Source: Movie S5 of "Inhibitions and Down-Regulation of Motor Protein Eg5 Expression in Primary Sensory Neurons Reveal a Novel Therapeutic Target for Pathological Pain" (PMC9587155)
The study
The authors study the motor protein Eg5 (kif11, kinesin-5), best known from cell division, in mature rat sensory neurons of the dorsal root ganglion (DRG). They test what blocking it does to pain behaviour, to the heat-sensing channel VR1 and to the cell membrane.

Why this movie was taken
It is one of three photobleaching movies (S3 to S5) of cultured DRG neurons, covering vehicle, the Eg5 inhibitor monastrol (100 µM), and monastrol with YS-49, an activator of PI3K/Akt signalling. From the file order this is probably monastrol plus YS-49, but no label confirms it. Green is FM1-43 (5 µM, 90 s), a dye loaded into the plasma membrane. The protocol is six images 2 s apart, one 20 s bleach at 405 nm, then 43 images 1.6 s apart. The bleached region covers about a quarter of the membrane of one neuron; the box marked 2 is probably a region of interest. The red line is not explained. No clock or scale bar is described.

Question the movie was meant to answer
How does membrane dye fluorescence in the bleached region behave over time under this treatment?

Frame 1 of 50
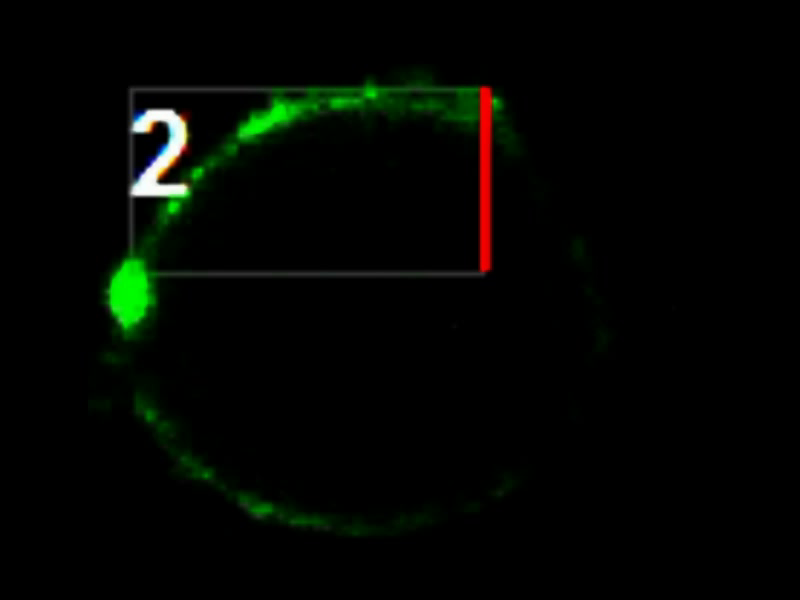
The cell is a cultured DRG sensory neuron, and its rounded soma is outlined by FM1-43. This amphipathic dye sits in the outer leaflet of the plasma membrane and fluoresces strongly only in lipid. The soma interior is dark, so little dye has detectably entered by endocytosis or, as known in other sensory neuron work, by permeating cation channels such as VR1.

In a fluid membrane, lipids and dye diffuse sideways, while exocytosis and endocytosis exchange patches with internal stores. Eg5 is a microtubule motor, so blocking it would reach the membrane indirectly, perhaps through vesicle delivery, the cortex or PI3K/Akt lipid signalling; YS-49, if present here, should push that last pathway up. Bleaching one arc asks whether unbleached dye can move in from neighbouring membrane, although dye exchange with the medium or vesicles could also refill it.

The neuron is now at its pre-bleach baseline, with the arc inside the box, probably the target, still fluorescent. Labelling is uneven: bright patches and puncta stud this arc, and the opposite side is faint, which may reflect membrane folds, attached material or a tilted focal plane. The very bright body beside the arc is perhaps a glial remnant, bleb or neurite stump, and could act as a local dye reservoir.

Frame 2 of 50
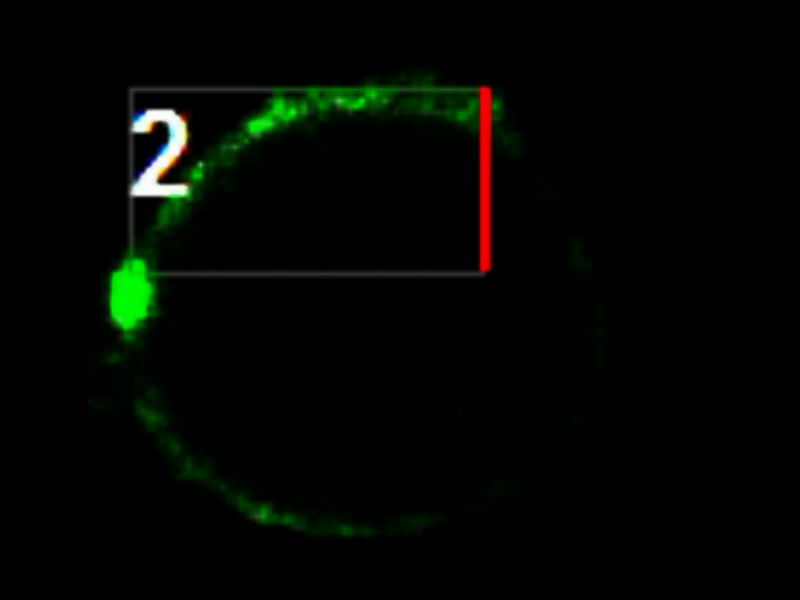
The neuron is still at its pre-bleach baseline: about 2 s on by the protocol, FM1-43 still outlines the boxed arc, and the soma interior remains dark, so there is no detectable dye uptake over this interval.

The membrane's coarse pattern persists, with the brightest patch on the arc, the body beside it and the faint far side all in place. In other cells, FM dyes and lipids typically diffuse at around 1 µm²/s, so a micrometre-sized excess of freely mobile dye should spread substantially within 2 s. The lasting patches are therefore probably structural, such as folded or attached membrane holding more lipid in the optical section, rather than local dye excess.

Finer grains do change, and one small punctum on the arc has blurred out. Slight membrane or focal movement, or scan noise, could explain this, so it is not evidence of vesicle fusion or retrieval. Such flicker sets the variability against which any later recovery must be judged.

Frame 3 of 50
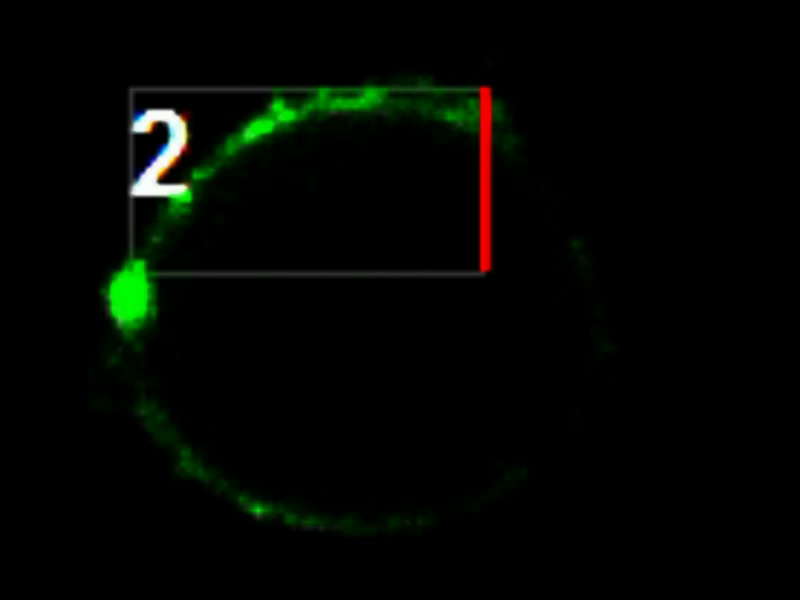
The neuron remains at its pre-bleach baseline, with FM1-43 held at the surface and the soma interior still dark, so neither bleaching nor detectable dye uptake has begun.

Within the boxed arc, the stretch between the bright body and the main patch now forms a more continuous, slightly brighter line, while the main patch stays in place. Lateral flow of dye from the body could in principle fill that stretch, but the membrane closest to the body remains dim, with no gradient running outward from it. A slight shift of the soma or its surface folds through the optical section, or scan noise, is more likely. The body looks saturated, so a modest loss of dye from it would not show.

The arc's dye signal can therefore vary locally within about 2 s without any bleach, and a similarly small, patchy rise afterwards would be weak evidence of recovery.

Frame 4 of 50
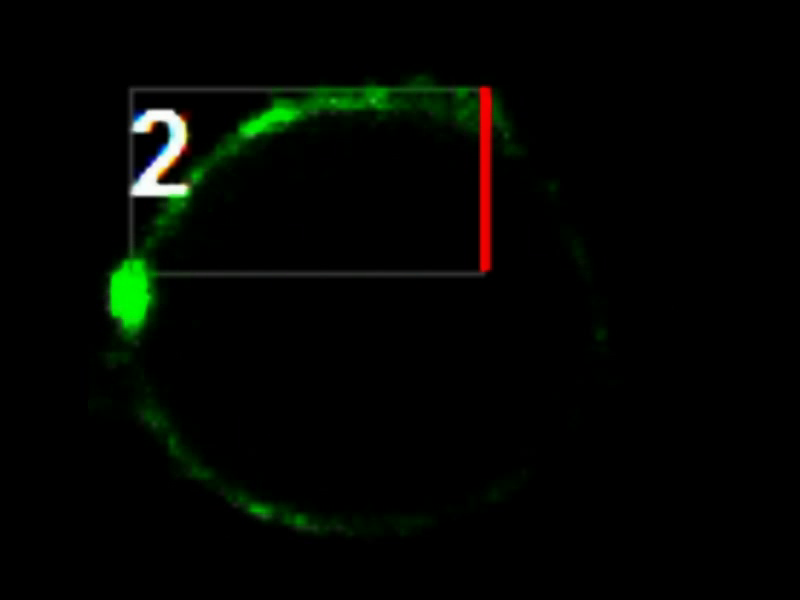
The neuron is still at baseline. FM1-43 remains at its surface and the soma interior stays dark, so the dye shows neither a bleach nor detectable internalisation over this further 2 s or so.

Within the boxed arc, the main patch, previously separate bright pieces, now reads as one smooth streak in the same place, and the small spot on its outer edge is no longer distinct. The membrane nearest the bright body looks slightly more filled in, while the bright spot farther along has dimmed. Dye spreading sideways between neighbouring spots could contribute. However, fine detail also shifts on the opposite arc and the faint side, so slight movement of surface folds through the optical section, or scan noise, probably explains most of it.

The patch's persistence still fits locally folded or attached membrane. The arc shows no obvious overall fading, so routine imaging is not visibly depleting the dye before the bleach.

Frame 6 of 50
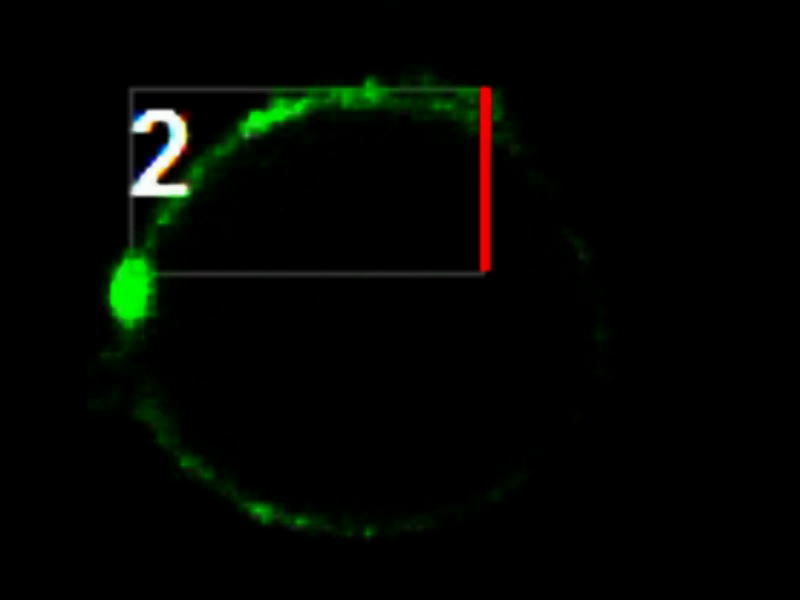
The neuron still holds FM1-43 at its surface about 4 s later, with the soma interior dark. If the protocol applies directly, this is the last pre-bleach image, and the boxed arc has not been visibly depleted of dye.

The main patch split into two pieces and then rejoined in almost the same place, so it probably remained one structure, consistent with folded or attached membrane. By the end of the interval, the bright body and the crest of the arc sit slightly farther outward together, while the opposite arc barely moves. A small tilt or shift of the soma, or scan distortion, explains this better than dye flow.

The membrane beside the body now forms a thin, faint line reaching it. The body may therefore be continuous with the neuron's surface, though simple contact would look the same. If it is continuous, its dye could later feed the bleached arc from that end, making recovery uneven along the arc.

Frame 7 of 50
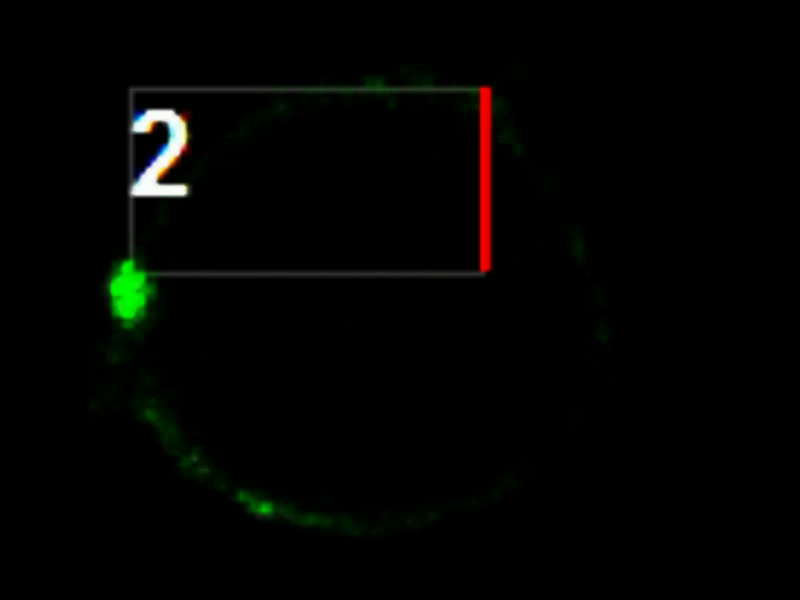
The neuron has now been bleached: the 405 nm light has destroyed most of the fluorescent FM1-43 in the boxed arc, confirming it as the target. The membrane itself probably remains, since a very faint outline follows the same curve. This residue could be unbleached dye or dye that moved in during the roughly 20 s exposure. The soma interior stays dark, whereas a gross membrane tear would be expected to let FM1-43 reach and brighten internal membranes.

The bright body has lost its upper edge, which reached the box, and has become mottled, so it is less saturated than before. It nevertheless stays bright beside nearly dark membrane, which weakens the idea that its dye flows freely into the arc. The opposite arc has also dimmed, more modestly, perhaps from scattered bleaching light, lateral dye exchange during the exposure, or a focal shift. Recovery should therefore be judged against this reduced reference. One post-bleach image cannot yet show refilling.

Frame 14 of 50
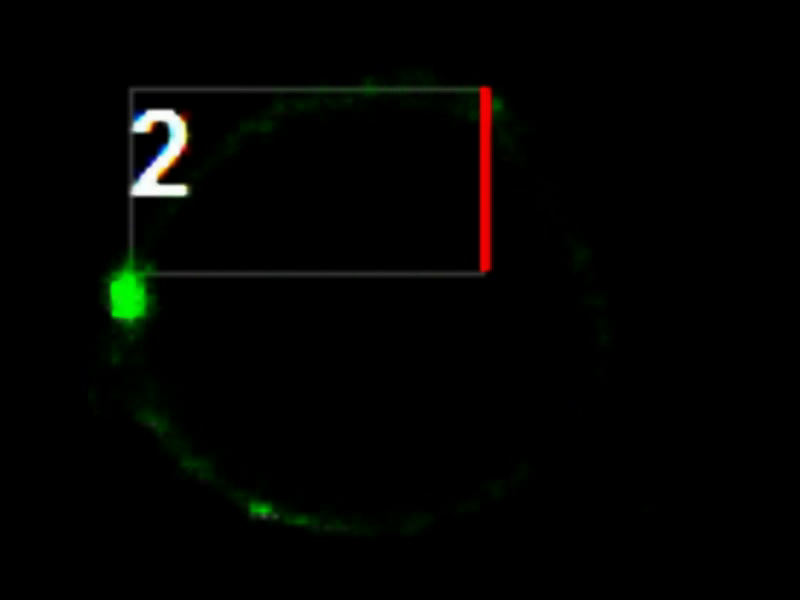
Over the roughly 11 s since the first post-bleach image, the neuron has regained a small but steady amount of FM1-43 fluorescence in the bleached arc. Followed along the moving membrane, the arc rises from about 10% to about 14% of its pre-bleach level, and the shoulder on the bright body's side roughly doubles, so the crest and shoulder now form a more continuous faint line. The opposite arc shows no matching rise, so brighter detection overall does not explain it.

The stretch nearest the body remains almost dark, so dye is not visibly spreading in from that end. At about 1 µm²/s, diffusion would carry dye only some 5 µm in this time, probably too little to refill the middle of an arc this long on a DRG soma from its ends. Dye from membrane just above or below the focal plane could reach it sooner; dye left in the medium or a slight focal shift could contribute. The dark interior shows no visible vesicle source.

The body's mottling has smoothed out, but its bright area stays about a third smaller than before the bleach, so it did lose fluorescence rather than merely flicker.

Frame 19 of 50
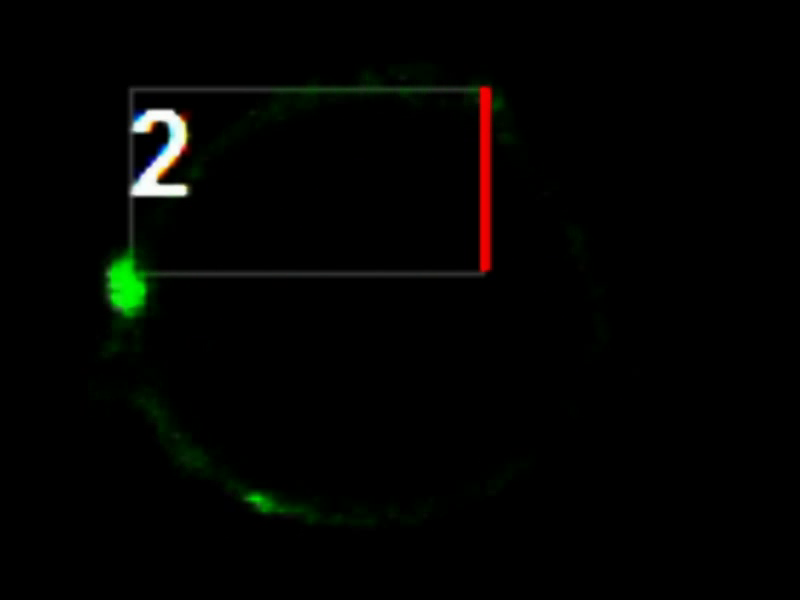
The neuron shows no clear further recovery of FM1-43 in its bleached arc over about 8 s. The faint line along the crest and shoulder persists. Toward the bright body, it lengthens and shortens between images, so its present reach is within flicker, not an advancing dye front. The membrane nearest the body is still almost dark, and the soma interior stays dark, with no visible internal dye supply.

If dye is entering sideways, it is too little or too slow to show here. Slow diffusion over a long arc, poor continuity with the body or few dye-bearing vesicles could each explain this, and none points specifically to Eg5 or PI3K/Akt.

The body, crest and bright patch on the opposite arc have all shifted slightly the same way, so the whole neuron has probably drifted. If the measuring box is fixed, the body's edge moving into it could mimic recovery, while crest membrane leaving it could hide some.

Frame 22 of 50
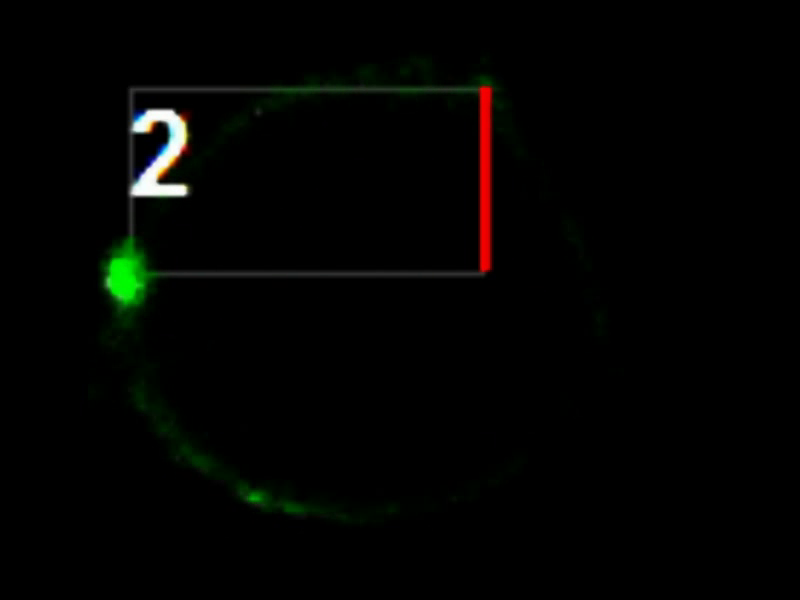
The neuron still shows no clear refilling of the bleached arc over about 5 s. A faint FM1-43 line remains along the crest and shoulder, but it fades out toward the bright body, with no dye front advancing from that end. The soma interior stays dark, so internalised dye is still not detectable.

The main change is probably movement: the body, the crest and the opposite arc have again shifted slightly the same way, consistent with the soma drifting or tilting on its substrate. The body's fringe now reaches farther into the box while part of the crest lies outside it. A fixed-box average could therefore rise without any dye entering the bleached membrane.

The bright patch on the unbleached arc has broken into smaller, dimmer spots. Imaging bleach, dye loss to the medium or a focal shift could explain this. Lateral spreading is possible too, but the surrounding arc shows no clear matching gain.

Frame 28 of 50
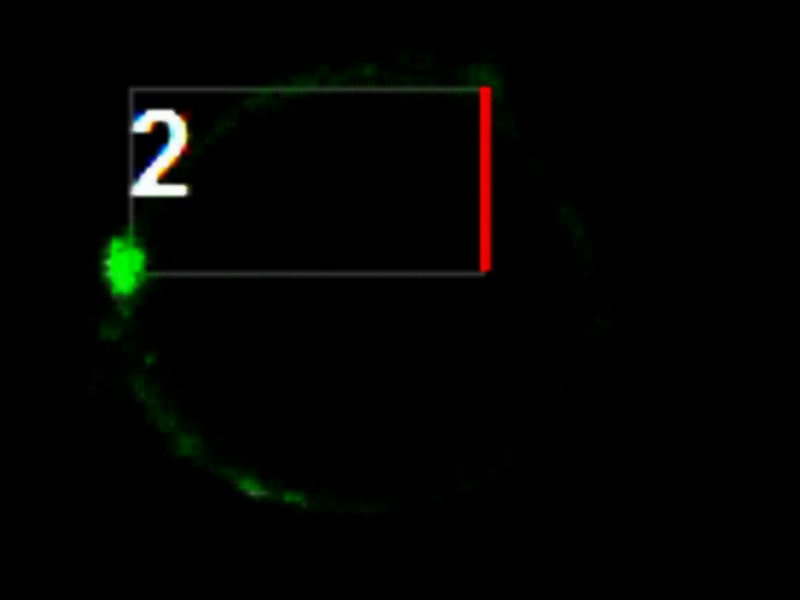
The neuron still shows no clear refilling of its bleached arc after about 10 s more, roughly 34 s after the first post-bleach image. The faint FM1-43 line on the shoulder briefly reached farther toward the bright body, then receded, so no dye front is advancing.

At about 1 µm²/s, diffusion would by now carry dye some 8 µm, enough to show near the arc's ends if labelled membrane adjoined them. The flanking membrane is itself dim, however, and the best-labelled unbleached arc lies opposite, so weak supply could limit refilling even in a fluid membrane. The body's dye still does not visibly enter.

The soma has drifted farther the same way, leaving much of the crest outside the box and more of the body inside. The opposite arc's bright patch rejoined into a streak and split again, so its earlier break-up was flicker rather than spreading. A spot inside that arc appears only in the last image, so it is not evidence of endocytosis.

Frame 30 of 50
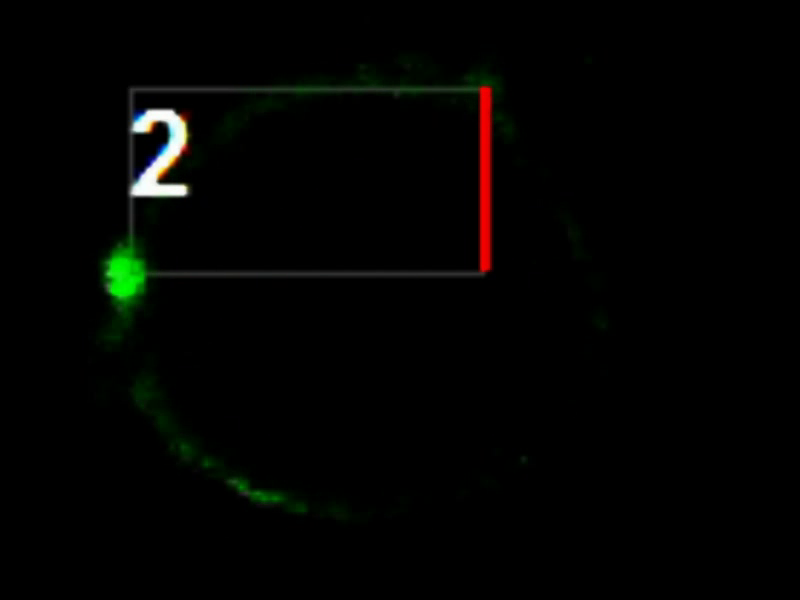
The neuron still shows no clear refilling of its bleached arc over this further 3 s or so. The faint FM1-43 line on the crest and shoulder is no stronger or longer than before, and the stretch toward the bright body stays almost dark.

The soma has instead moved partway back: the body, crest and opposite arc have shifted together against the earlier drift. The neuron is therefore probably rocking or creeping on its substrate, or the stage is wandering, rather than drifting steadily. With less of the body and more of the crest inside the box, a fixed-box average could now fall without any dye leaving the bleached membrane.

The spot inside the opposite arc was gone by the next image, so it was not a lasting endocytic vesicle, and the soma interior remains dark. A faint tail now joins the body to nearby unbleached membrane, but this could be contact or focus as easily as continuity.

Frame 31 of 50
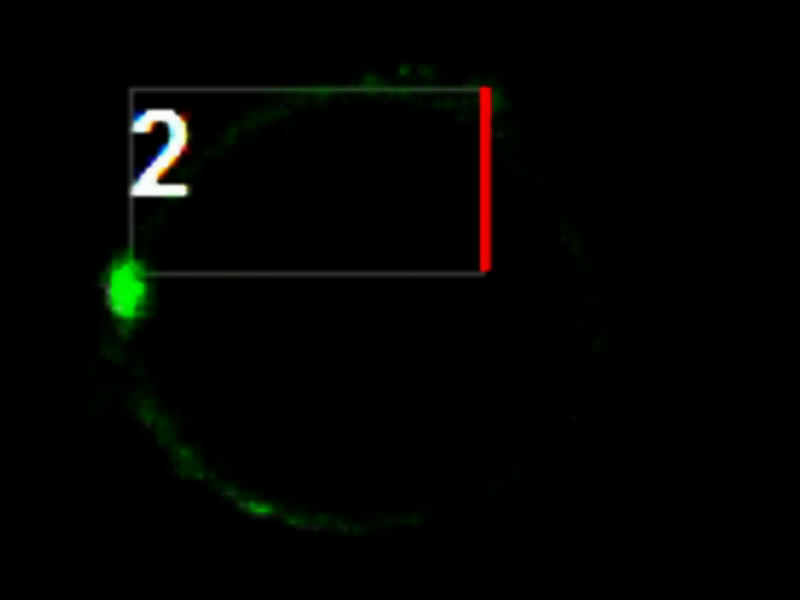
The soma, or the stage beneath it, has continued its return movement, and the neuron still shows no clear refilling of the bleached arc. Within roughly 1.6 s, the bright body and the opposite arc have shifted together by similar amounts, carrying most of the body out of the box and part of the crest into it. Shared motion this quick fits a stage or whole-cell shift better than remodelling of the neuron's cortex.

The faint FM1-43 line on the shoulder looks slightly more continuous, and small spots just outside the crest are crisper. The opposite, unbleached arc has also changed: its bright patch is more compact and its dim end can be traced farther. Because the changes occur on both sides, a small change of focal plane probably explains them better than dye entering the bleached arc. The body's tail toward unbleached membrane has faded, so its continuity remains unproven, and the soma interior stays dark.

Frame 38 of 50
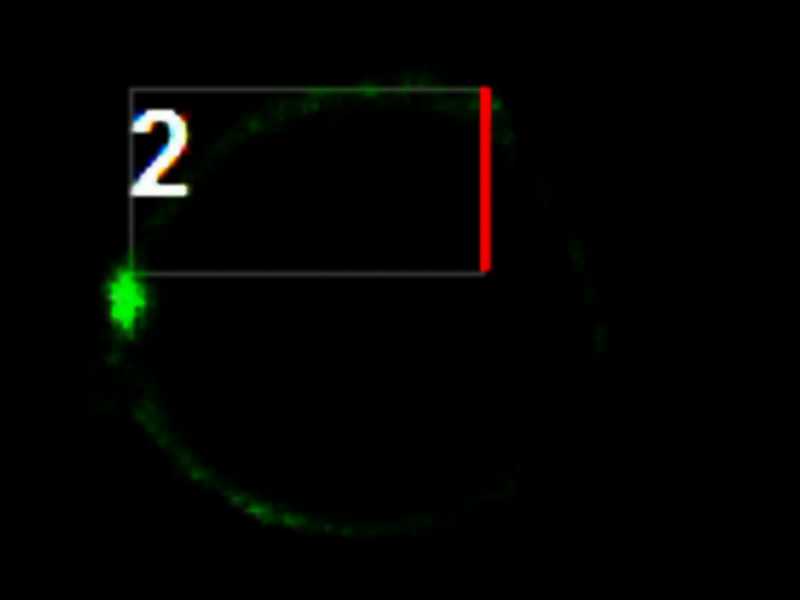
The neuron now holds slightly more FM1-43 signal in its bleached arc, at about 16–19% of the pre-bleach level, but it is not climbing steadily. The extra signal shows in the first image of this interval, as the soma or stage settled from its return shift, and it sits mainly on the crest. The shoulder then only flickers, and a faint extension toward the bright body comes and goes. No gradient leads out of the body.

The opposite arc shows no matching rise, and its streak ends thinner and more broken, so a uniform increase in detected light does not explain the change. Its coincidence with the movement makes tilt or focus the likelier cause, and the dim far flank also becomes slightly more traceable. If part of it is real, dye arriving from labelled membrane above and below the focal plane would fit better than a front entering from the arc's ends. At about 1 µm²/s, diffusion could by now, about 50 s after the first post-bleach image, span roughly 10 µm.

The body has slipped a little farther out of the box, so it should not inflate a fixed-box average here. The soma interior stays dark, leaving vesicle supply undetected.

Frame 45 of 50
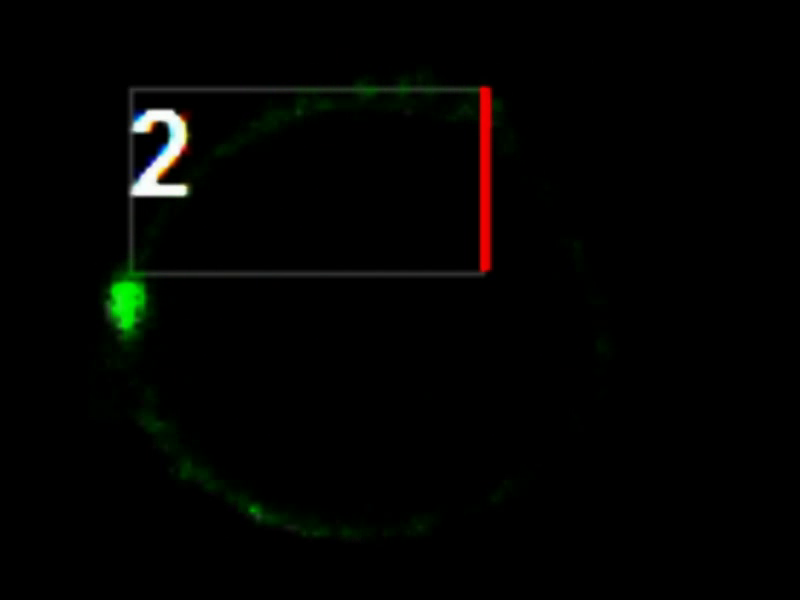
The neuron holds its slight FM1-43 return in the bleached arc but does not clearly add to it over about 11 s, roughly 61 s after the first post-bleach image. The faint line on the crest and shoulder stays visible throughout and ends a little more continuous, while its extension toward the bright body comes and goes. The arc holds about 16% of its pre-bleach signal, above the roughly 10% left just after the bleach, so residue alone does not account for it.

On the opposite arc, the streak flickers and ends dimmer, mostly as one bright spot, so normalising to that membrane could make recovery look larger than it is. If each scan bleaches a little dye, slow entry from out-of-focus membrane could be roughly cancelled, giving a near-plateau without an immobile pool.

The body stays almost still and its membrane gap on the unbleached side remains faint, so there is still no sign that it feeds dye into either arc. The soma interior stays dark.

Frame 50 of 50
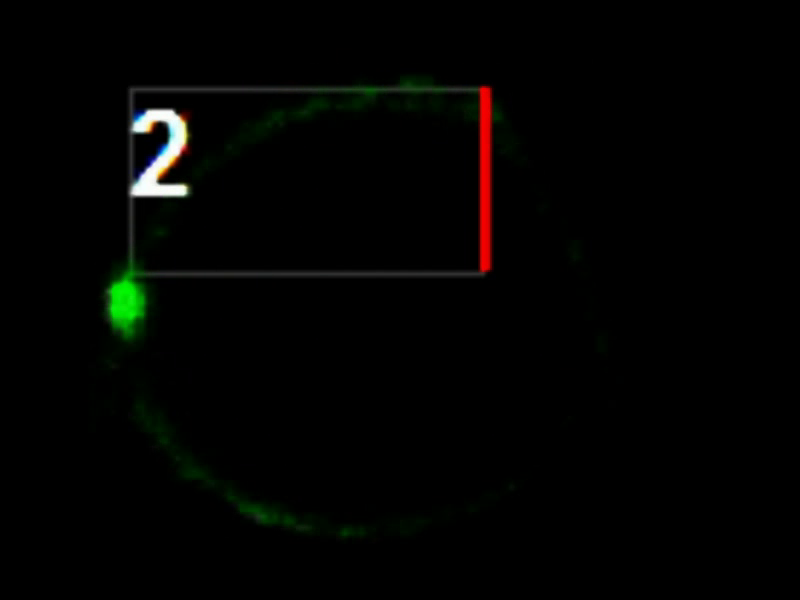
The neuron ends the recording with its bleached arc still only weakly labelled, at about 17% of its pre-bleach signal some 69 s after the first post-bleach image and with no clear gain over the last 8 s. The FM1-43 line on the crest and shoulder persists in every image and ends fairly continuous. Beyond it, faint flecks toward the bright body come and go, so no dye front has formed.

The opposite arc's single bright spot has spread back into a smoother streak, so the earlier reduction to one spot was at least partly flicker. Overall, however, that arc is down to between a half and two thirds of its pre-bleach signal. The body is nearly still and still the brightest structure, and the faint specks between it and the unbleached arc do not last, leaving its continuity unproven.

Over the whole recording, the neuron shows a small, partial return, most of it within the first 20 s or so after the bleach, probably from labelled membrane outside the optical section. Slow diffusion, scarce neighbouring dye and scan bleaching remain hard to separate. The soma interior never visibly fills, so vesicle supply stays undetected, and this one cell cannot assign the outcome to Eg5 or PI3K/Akt.

